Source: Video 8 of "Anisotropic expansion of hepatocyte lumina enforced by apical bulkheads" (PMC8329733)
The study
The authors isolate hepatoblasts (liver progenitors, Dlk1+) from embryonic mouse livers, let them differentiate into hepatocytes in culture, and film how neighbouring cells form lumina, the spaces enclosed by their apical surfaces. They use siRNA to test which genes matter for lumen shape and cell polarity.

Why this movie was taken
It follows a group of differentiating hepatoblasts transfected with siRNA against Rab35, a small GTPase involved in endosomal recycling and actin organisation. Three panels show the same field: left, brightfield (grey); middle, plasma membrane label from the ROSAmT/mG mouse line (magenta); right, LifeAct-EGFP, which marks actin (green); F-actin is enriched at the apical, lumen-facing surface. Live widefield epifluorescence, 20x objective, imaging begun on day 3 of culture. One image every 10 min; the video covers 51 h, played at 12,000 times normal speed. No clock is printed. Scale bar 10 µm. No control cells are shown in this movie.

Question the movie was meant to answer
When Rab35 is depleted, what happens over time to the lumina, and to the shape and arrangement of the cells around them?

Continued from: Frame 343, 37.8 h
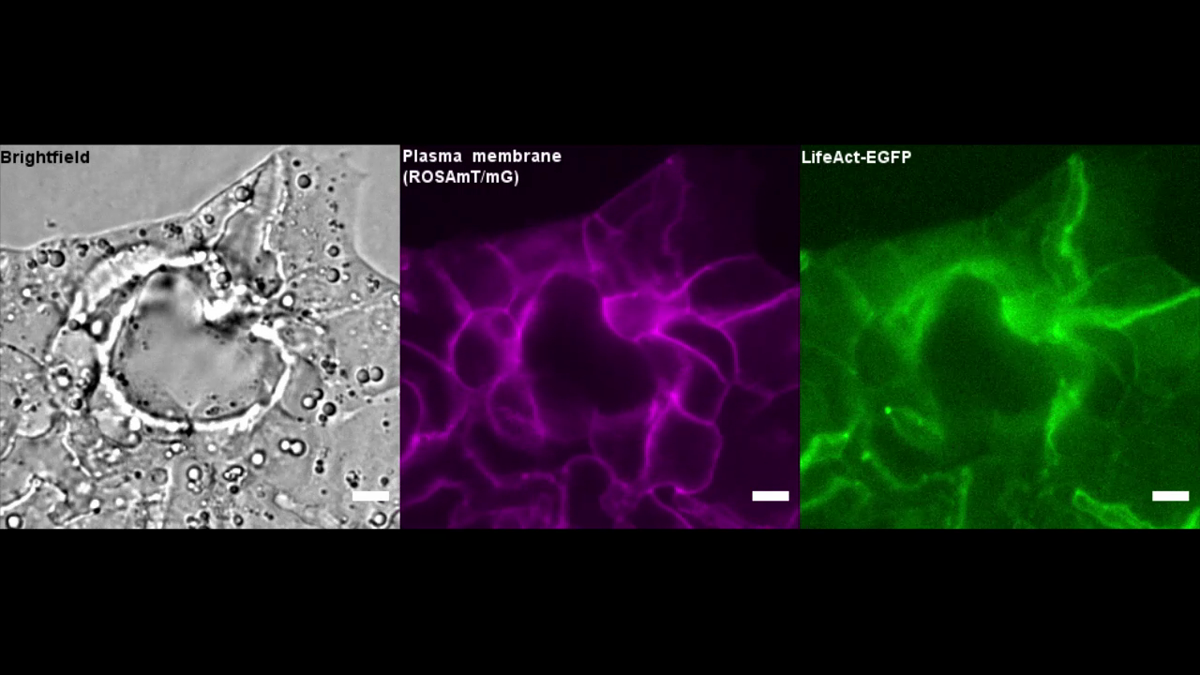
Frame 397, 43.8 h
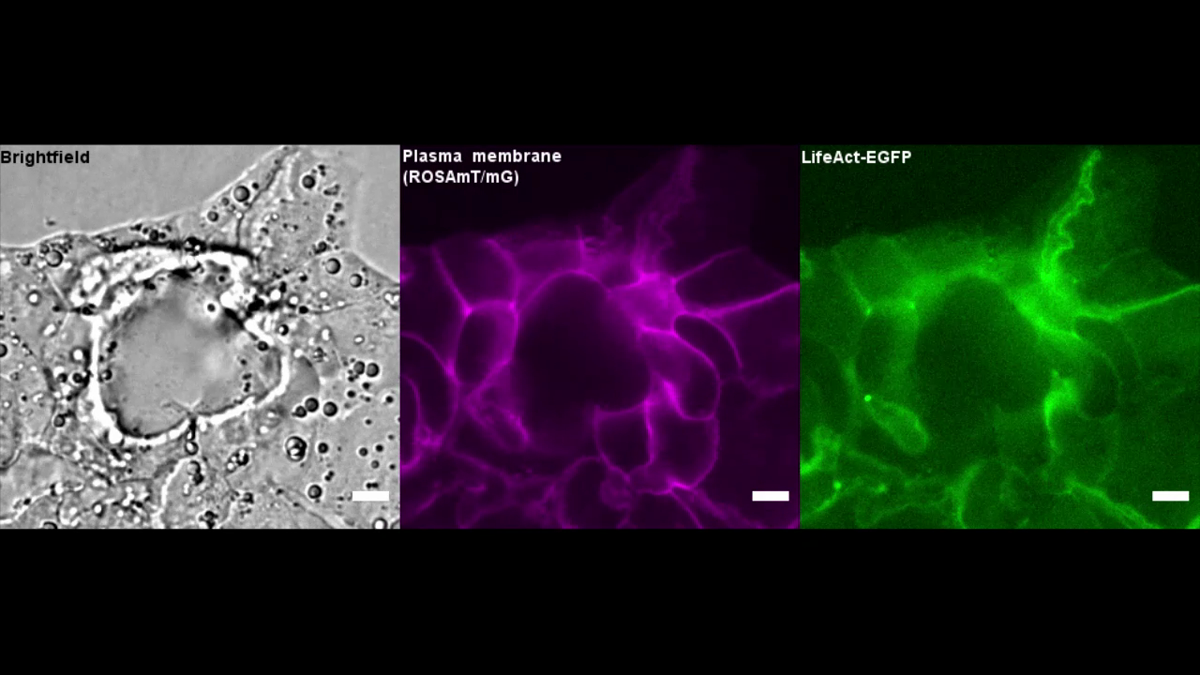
The large lumen is losing its notch, with little overall growth. From about 38.8 to 41.8 h the indented wall flattens, and the kidney-shaped space becomes broad and rounded, while its projected area rises by less than 10% after about 40 h. The compact cell that projected into it is flattened against the wall, and its LifeAct cap spreads into an oblique band that stays bright. Actin-rich cortex therefore still lines this stretch, but its resistance probably falls relative to the lumen's pressure; the small gain in area fits local yielding better than strong inflow. The notch I attributed to distributed stiffening was temporary.

The lumen now meets resistance on its deep side, where two cells stand out as rounded profiles and indent the wall, with a bright LifeAct band at their contact. On the opposite flank, a round cell lengthens along the lumen, probably compressed by its widening.

A small actin-lined loop there opens modestly, so narrower spaces are not all closing. The marginal actin band stays fairly straight until about 42.8 h, then buckles within an hour along with nearby membrane, suggesting sudden slackening or contraction of the marginal cells. Rounding still dominates, but Rab35's role needs controls.

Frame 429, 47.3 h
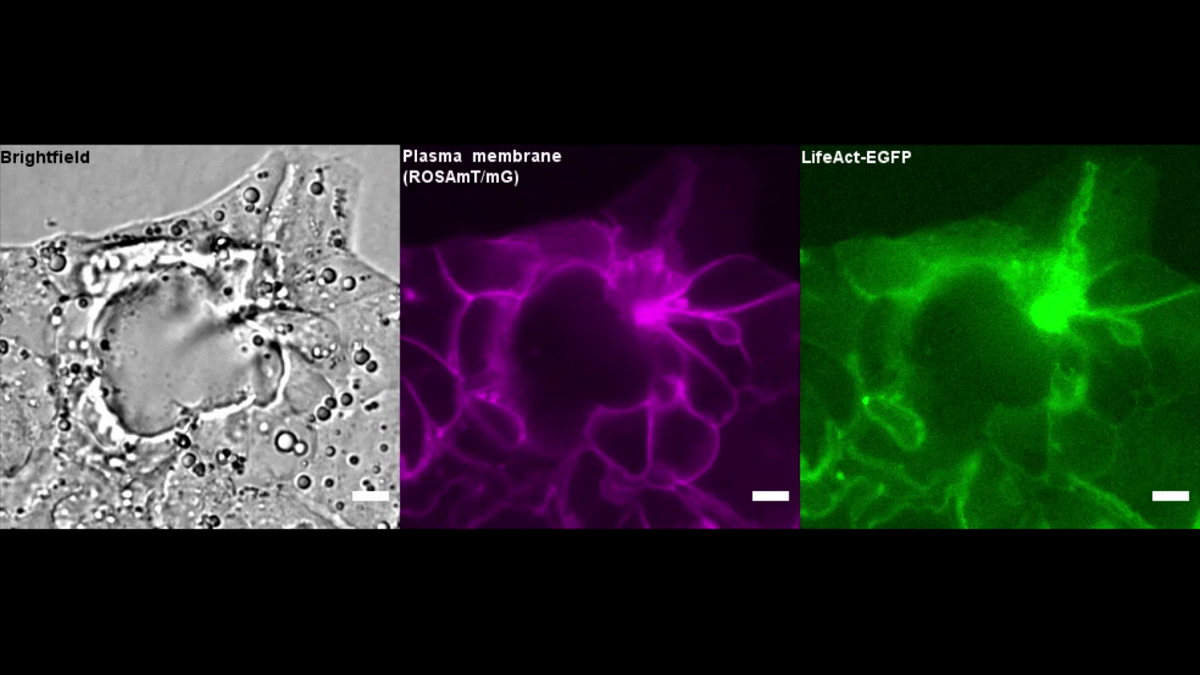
The compact, actin-capped cell beside the large lumen abruptly contracts, pulling its surroundings inward. Until 47.0 h it changes little beyond modest narrowing, holding a polygonal body with strong LifeAct along the lumen wall. LifeAct then jumps within a single 10-min step, and by 47.3 h the cell has condensed into an intense, rounded focus rich in both membrane and LifeAct. Neighbouring membranes converge on it like spokes, and the sheet toward the free margin wrinkles radially, so force is probably being transmitted through cell junctions. Actomyosin contraction is likely; apoptotic rounding or extrusion could look the same, and cell thickening would itself brighten the widefield signal. A small loop lined by membrane and LifeAct appears beside the focus, along the contact with an elongated neighbour, perhaps a bleb or a pocket opening at that contact.

The large lumen survives this pull without draining, with no measurable loss of projected area, so its seal evidently holds. On its deep side, the LifeAct band between the two rounded cells opens into a small outlined profile, possibly a new apical pocket. The marginal band largely straightens by 45 h, so its buckling was temporary. Whether Rab35 loss predisposes cells to such contraction needs controls.

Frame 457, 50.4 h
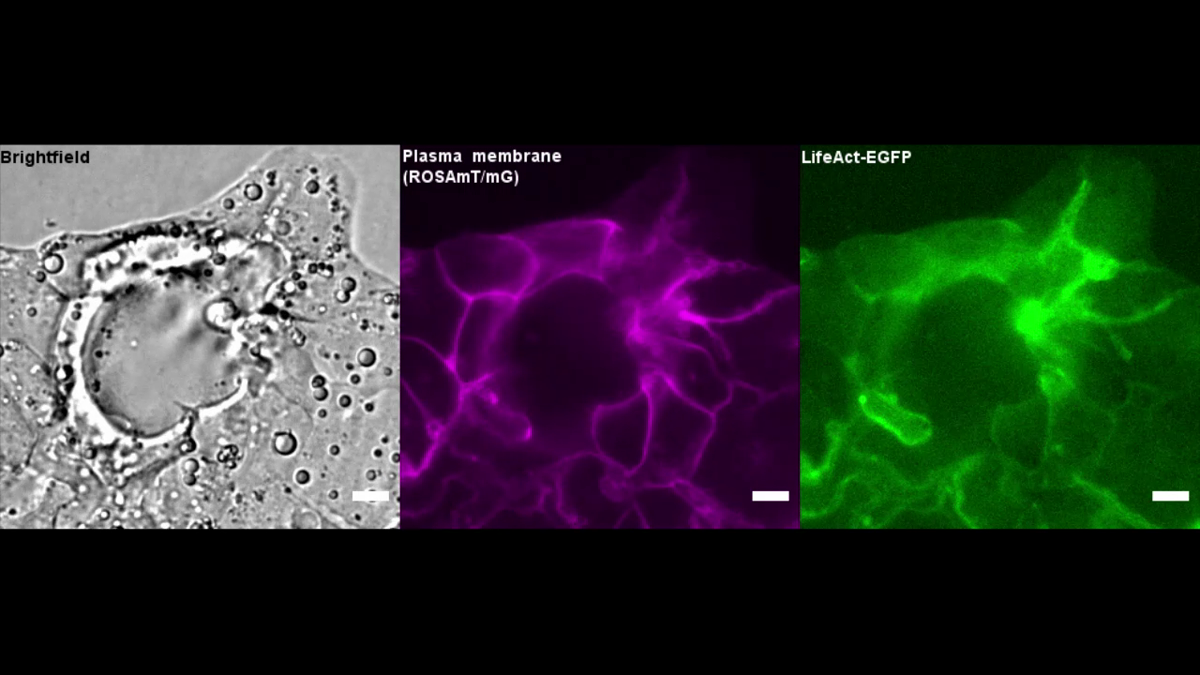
The actin-rich cell beside the large lumen breaks down its single contracted focus into an irregular mass, then leaves a compact body at the lumen wall. LifeAct spreads away from the lumen into a lobed, bleb-like mass by 48.3–48.9 h, which mostly disperses by 49.5 h. From about 48.8 h a rounded, refractile body roughly 8 µm across appears in brightfield beside the remaining focus, and it bulges into the lumen through 50.4 h. This strengthens the extrusion reading, probably of a dying cell or fragment, though a large bleb is possible and no death marker was used.

The radial wrinkles toward the margin relax as an actin-outlined cell profile opens there, suggesting that neighbours spread as tension falls. By 50.4 h, LifeAct condenses again at that profile's corner, so contraction continues. The loop beside the focus becomes a chain of small pockets along the elongated neighbour by 47.5–47.7 h, then an elongated profile that thins to a strand. Blebs or fluid-filled pockets would both fit; in cultured hepatocytes, injecting fluid into canaliculi makes apical membrane bleb into the cytoplasm (PMC9930133), but pressure was not measured here.

The large lumen loses its lobed extension but stays open and rounded. On its opposite flank, the actin loop narrows into a slimmer, brighter space, so elongated apical spaces still form; attributing the dominance of the rounded one to Rab35 loss needs controls.

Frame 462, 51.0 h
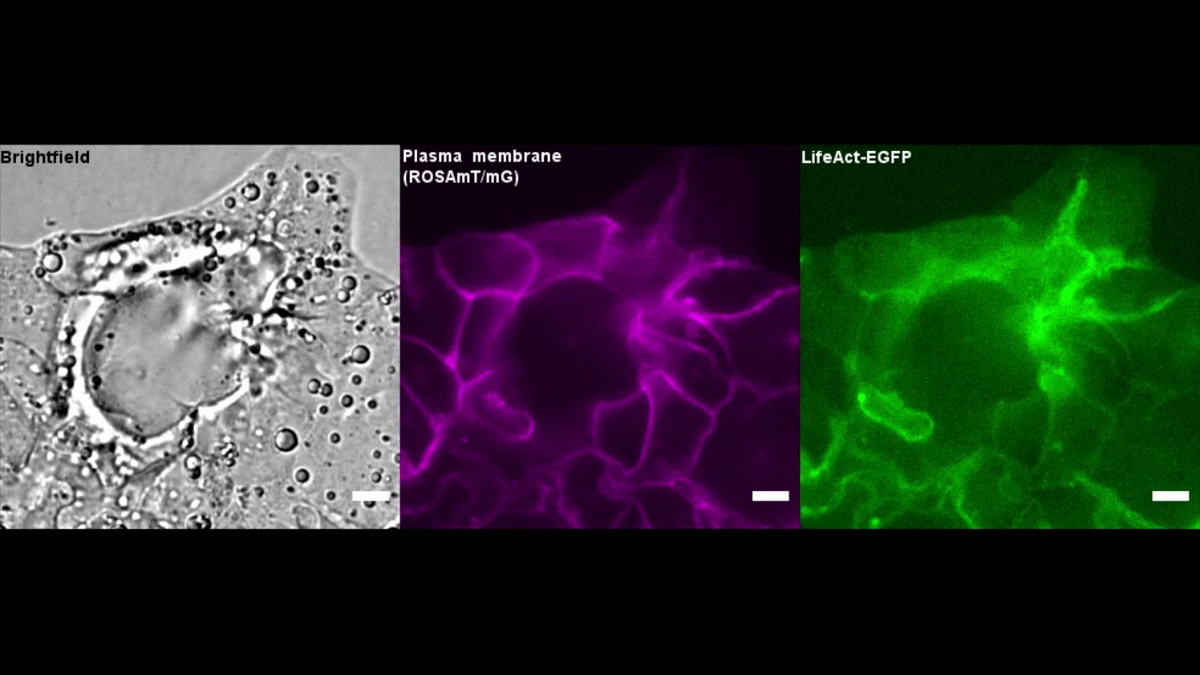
The contracted cells beside the large lumen release their tension quickly, then begin to bleb again. Between 50.6 and 50.7 h, the intense LifeAct focus at the lumen wall loosens into a streaked patch, and the actin mass at the neighbouring profile's corner thins to a cortical line with a small bud. The refractile body bulging into the lumen disappears in the same step, leaving a ruffled patch. Loss of body and actin together fits a large bleb being retracted as actomyosin disassembles. However, a small round body, about 4–5 µm across and not evident just before, lies free over the lumen from 50.8 h and shifts position by 51.0 h. Part of the bulge may therefore have been shed or burst, although passing debris is possible, so retraction and extrusion both remain open. The corner stays thin until 50.9 h, then sprouts a lobed, actin-rimmed cluster by 51.0 h, suggesting renewed cortical contraction. Membranes still converge on the site, so some tension probably remains.

The large lumen barely changes, so its seal survives this episode too. The movie ends with one broad, rounded lumen surrounded by bent cells, beside narrower, unstable spaces. That would fit Rab35 loss favouring rounded over canalicular lumina, but establishing it requires control cells.

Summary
The differentiating hepatoblasts enclose apical spaces whose shape reflects filling, sealing and actin-supported wall tension. Early on, these spaces are unstable: a marginal compartment tightens with a rise in LifeAct and collapses at 1.9–2.2 h while the loop beside it swells, crumples and later reopens. A two-lobed compartment shrinks, then opens into a broad bent lumen at 13–17 h. From 18 to 20 h the bent lumen closes as its larger neighbour expands. By 28.8 h the cells on one side fan around the large lumen, with LifeAct concentrated where they meet its wall. A slit-like space beyond it bows open, then collapses after 32.4 h. The large lumen grows from roughly 200 to 1,600–1,800 µm² in projected area (about 15 to 45–50 µm across), most of it before 40 h. Its notch flattens by 41.8 h with little further growth, and its neighbours are flattened or bent. After 47.0 h an actin-rich cell contracts, blebs and partly relaxes, yet the lumen stays open at 51.0 h. Fluid pressure and actomyosin tension probably drive these changes, but neither was measured.

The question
Partly. In this Rab35-siRNA culture, several irregular apical spaces give way to one dominant, broadly rounded lumen, and the cells around it become wedge-shaped, curved or flattened in a cyst-like arrangement. The 0.0 and 17.1 h frames show the multiple spaces; 28.8, 43.8 and 51.0 h show the rounded lumen and bent cells. Growth is not steady, and narrow actin-lined spaces still form and persist, so elongation is not abolished. This movie alone has no control siRNA, measure of Rab35 depletion or rescue. Two films from the same study whose captions mention no Rab35 silencing offer a comparison: lumina form or remain narrow tubes (Video 3), and a rounded lumen about 10 µm wide becomes a tube about 5 µm wide (Video 4). A second Rab35-silenced film shows a rounded lumen growing (Video 7). Later work in the same culture system reports that Rab35 silencing removes apical bulkheads, makes lumina expand isotropically and yields multicellular cysts (PMC11607689). Rounding through Rab35 loss is therefore the likely explanation. However, that paper also notes occasional abnormally large lumina in control wells, so one field cannot prove the cause or show how common it is. Widefield images leave the three-dimensional shape uncertain.

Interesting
1. The bent lumen empties while its neighbour expands (18–20.2 h). They could be exchanging fluid, or the larger could compress the smaller. I am confident of the timing, not the cause. A cell-impermeant dye injected into one lumen, with confocal volume tracking, would separate these.

2. Thin LifeAct lines cross the large lumen at about 6.5–14 h and lose their continuity by 16–17 h; from 28.8 h it shows no clear actin-rich partition, only fine brightfield lines at its deep wall after 37 h. Hepatocyte bulkheads traverse the lumen, contain actomyosin and help canaliculi hold pressure (PMC9930133), so the early lines might be short-lived bulkhead-like folds whose loss permits widening. They might equally be seams between cells above or below the lumen. My confidence in the lines is good, in their identity low. Control and rescued cells imaged by confocal or electron microscopy would test this.

3. One cell's LifeAct jumps within 10 min, and by 47.3 h it has pulled its neighbours in while the lumen stays open. The junctions may withstand or adapt to high tension. The condensation is clear; its cause (actomyosin activity or dying-cell extrusion) is not. Myosin and ZO-1 reporters, a caspase sensor and laser ablation could distinguish these.

